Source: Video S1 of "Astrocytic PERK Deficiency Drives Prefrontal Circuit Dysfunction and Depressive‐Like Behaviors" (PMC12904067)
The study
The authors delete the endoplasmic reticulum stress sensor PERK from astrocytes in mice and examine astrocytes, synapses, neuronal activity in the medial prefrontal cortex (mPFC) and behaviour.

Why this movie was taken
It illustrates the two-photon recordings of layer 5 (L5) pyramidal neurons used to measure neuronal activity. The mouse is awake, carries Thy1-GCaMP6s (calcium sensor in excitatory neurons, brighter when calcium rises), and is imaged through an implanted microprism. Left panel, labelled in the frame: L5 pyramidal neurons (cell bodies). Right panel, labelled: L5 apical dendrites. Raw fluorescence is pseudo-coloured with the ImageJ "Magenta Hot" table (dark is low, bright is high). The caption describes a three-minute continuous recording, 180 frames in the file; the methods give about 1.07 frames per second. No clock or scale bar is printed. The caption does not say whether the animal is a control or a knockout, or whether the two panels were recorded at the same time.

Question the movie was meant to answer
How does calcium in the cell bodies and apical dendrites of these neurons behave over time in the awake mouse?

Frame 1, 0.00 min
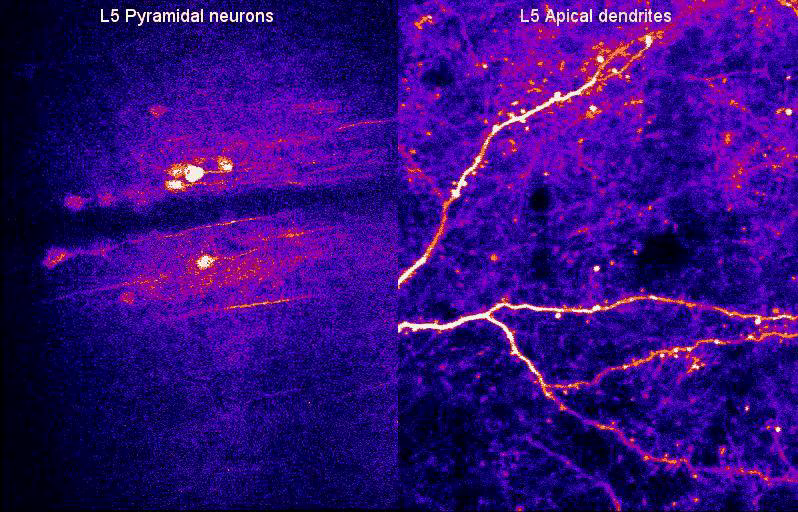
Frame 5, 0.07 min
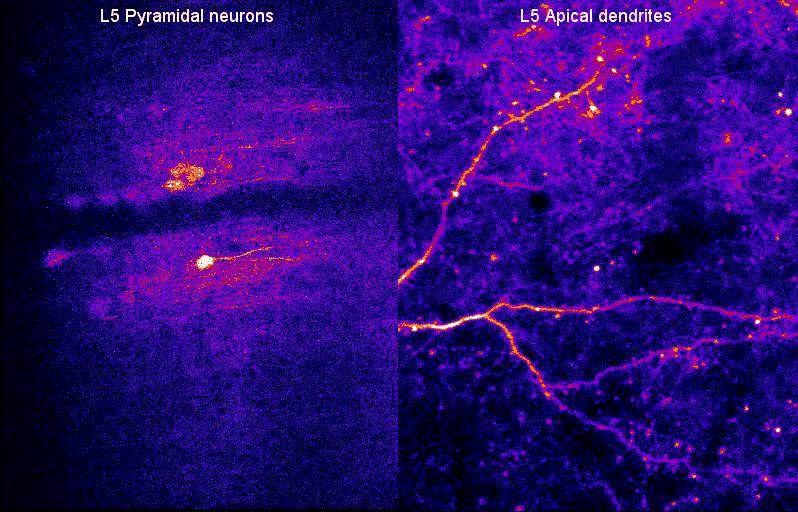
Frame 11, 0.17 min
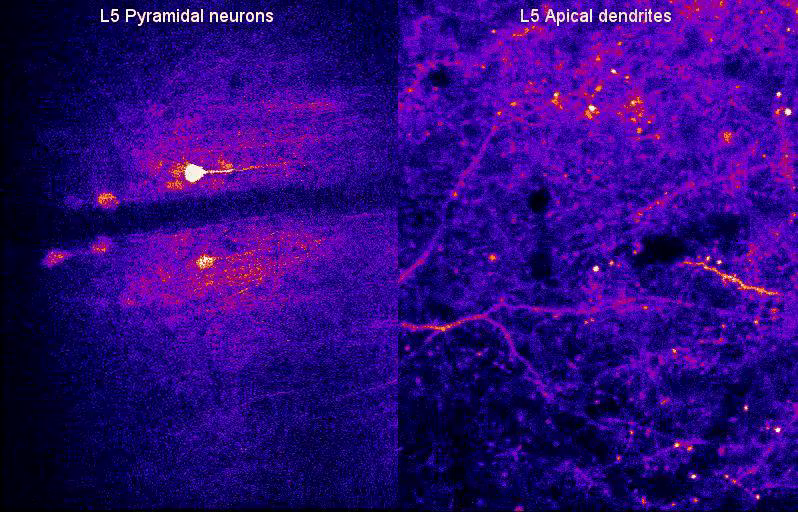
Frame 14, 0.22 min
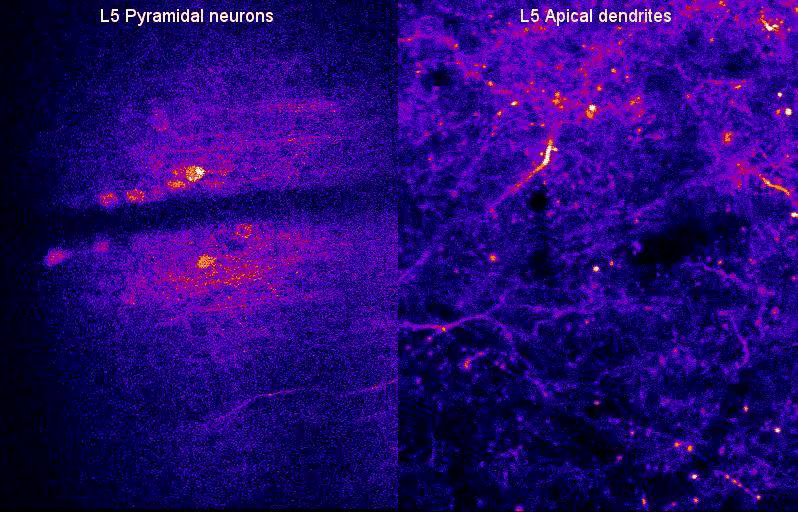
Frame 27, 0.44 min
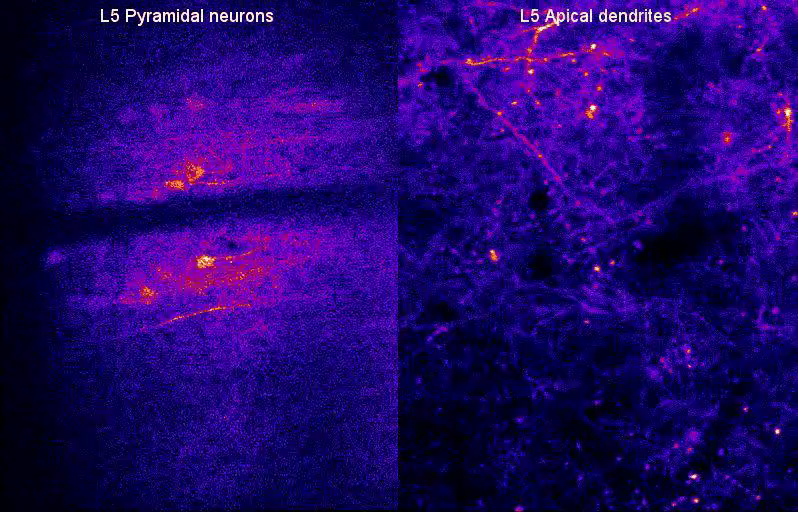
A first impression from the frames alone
Groups of dendrites may recur in a preserved order, roughly once a minute. The notes say fixed groups relight, but do not compare their order. C = branches around the vessel-like gap plus the field edge; K = compact spiny segment; B = top tuft plus long dendrites; A = gap-side and edge segments of the 0.49 min wave; T = branched tree with its oblique partner. Seen in frames: T 0.00, part of B 0.34, A 0.49, C 0.82, K 1.02, B 1.11, A 1.34, T 1.44, C 1.88, K 1.96, B 1.98, T 2.63, C 2.82, K 2.90 and part of B 3.00 min. C-K-B keeps its order three times; T comes before the next C twice; A follows B twice and is missing or very weak in the last cycle. C returns after about 64 and 56 s, and B after about 46, 52 and 61 s. Inference: an infraslow state rhythm (arousal, neuromodulator, perhaps astrocyte-linked) could walk activity through tufts in sequence. The grouping and ordering are post hoc, K also fires out of order, gaps between groups vary several-fold, and there are only about three cycles.

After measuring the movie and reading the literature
Dendrites relight in sets, fixed order unproven
In this three-minute movie of one mouse's prefrontal cortex, sets of dendrites light up together again and again, but a fixed firing order repeated once a minute is seen clearly only twice and does not stand out from chance when the sets are chosen without looking for an order.

Two things must come first. The cause (arousal, neuromodulator, astrocyte) cannot be tested: the movie has no state signal and there is no second movie. And the order tests that could be run on sets chosen blind to order came out against the claim, though with limited power.

What is seen is recurrence. In one field of one mouse, sets of layer-5 apical branches rise together and decay over several frames, and clustering by shared onset alone recovers the same event times. Co-activation across one tuft is well documented; that each set is one or few neurons is inferred.

The claim is that these sets take turns in a preserved order about once a minute. The gap branches (C), spiny segment (K) and long dendrites (B) do so twice, at 47-63 and 110-119. A third run at 166-176 needs the top tuft to stand for B, but the tuft also fires alone at 16. Three of six K events lie outside the run. The edge set A, said to be missing at the end, fires at 166 together with C, before K, so its place changes.

On the reader's groups some numbers favour an order: repeated transitions p=0.019, C-K-B with loose B down to 0.02-0.04 after correction in one window. With strict B nothing survives correction. These groups were picked because they seemed to recur. In blind clusters neither repeated triplets nor repeated transitions (p about 0.37) exceed shuffles. A planted-sequence control shows that this triplet test finds eight tightly ordered groups but usually misses four or five. A loose, small order is therefore not excluded.

The rhythm fares similarly. Intervals look regular for the reader's groups (p=0.0026) and for nine blind clusters (p=0.004), but not once long events are allowed a 15-frame minimum gap (p=0.36-0.64); there is no shared 40-80 frame period. Only 10 of 38 intervals are 45-75 frames.

Frames are not duplicated and stable spots show no clear shared focus change. K onsets, however, lie near small lateral steps (p=0.022, uncorrected), while C, T, A and long B do not, so movement may contribute to K's place in the order. Dendrite-panel noise is correlated over a few frames, so short lags are unsafe.

The paper plots dendritic rates and somatic correlations, no dendritic order. Minute-scale sequences are known in entorhinal cortex and were not found in visual cortex; prefrontal infraslow rates follow arousal.

Verdict: recurring sets confirmed; preserved order seen in two strict cycles and not shown beyond chance; once-a-minute rhythm not supported. The label 'not real' refers to the order and rhythm as claimed, not to the recurrence.

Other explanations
1. Slow arousal or behavioural state recruiting neurons in a loose preferred order. For: C-K-B in 2-3 cycles; recurrence lags of 50-71 frames for several sets; mPFC infraslow rate tracks pupil (PMC6458908). Against: lags differ between sets, A and C go from 18-31 frames apart to simultaneous, no common period. Cause untested: no state signal. About 16%.

2. Brain movement changing the focal plane. For: the vessel gap changes shape, 2.3 px jump at 57-60, K onsets near lateral steps (p=0.022 uncorrected). Against: C, T, A and long B show no such link; fast rise and slow decay; stable puncta not clearly shared. About 8% as main cause of the order, more likely as a contributor to K alone; movement could also be real behaviour driving K.

3. A strict stereotyped once-a-minute sequence. For: loose C-K-B three times. Against: A displaced, 3 of 6 K events outside it, tuft splits from B, blind tests null, no common period. About 5%.

4. Looped or spliced frames. Against: no duplicates, highest similarity between separate recurrences 0.66. Under 1%.

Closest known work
Nearest: PMC10781645 (opened in passages). Minute-scale oscillatory sequences in mouse entorhinal cortex, 421 sequences in 15 sessions. Same: ordered recurrence over tens of seconds to minutes. Differs: region, hundreds of cells, long records; the authors found none in parasubiculum or visual cortex, although some cells there were ultraslow and periodic. Left as new: only an untested possibility of a loose order among three sets of prefrontal dendrites.

PMC6458908 (opened): mouse mPFC infraslow firing follows arousal, neurons with opposite phases; same region and time scale, no dendritic order.

PMC12021030 (opened in passages): quasi-periodic ordered spiking cascades tied to pupil, 3-10 s, so much faster.

PMC6974354 (opened in passages): branches of one L5 tuft in awake V1 highly correlated (r about 0.92); explains the sets.

PMC8376248 (not opened; title and abstract opening): recurring ensembles in awake visual cortex.

Nine searches of open-access titles and abstracts found no report of ordered minute-scale recurrence in mPFC apical dendrites (34 and related).

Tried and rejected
Looped or duplicate frames. Lateral motion and puncta as focus proxies; gap area is confounded by nearby neuropil glow. NMF parts split one tree, so replaced by ROIs and co-onset clusters. Onset images aligned on C: the C event matches (0.26-0.38), then same-lag similarity falls to about zero apart from one 0.27, so no fixed-lag replay. Two-tile clusters in a check are too noisy and their triplet test did not run (their intervals were slightly more even than random, 0.41-0.44 v 0.49-0.51). A check returned nothing and was rerun as a check. Regularity in blind clusters was retested and depends on the assumed minimum gap. The soma panel was not used as a test.

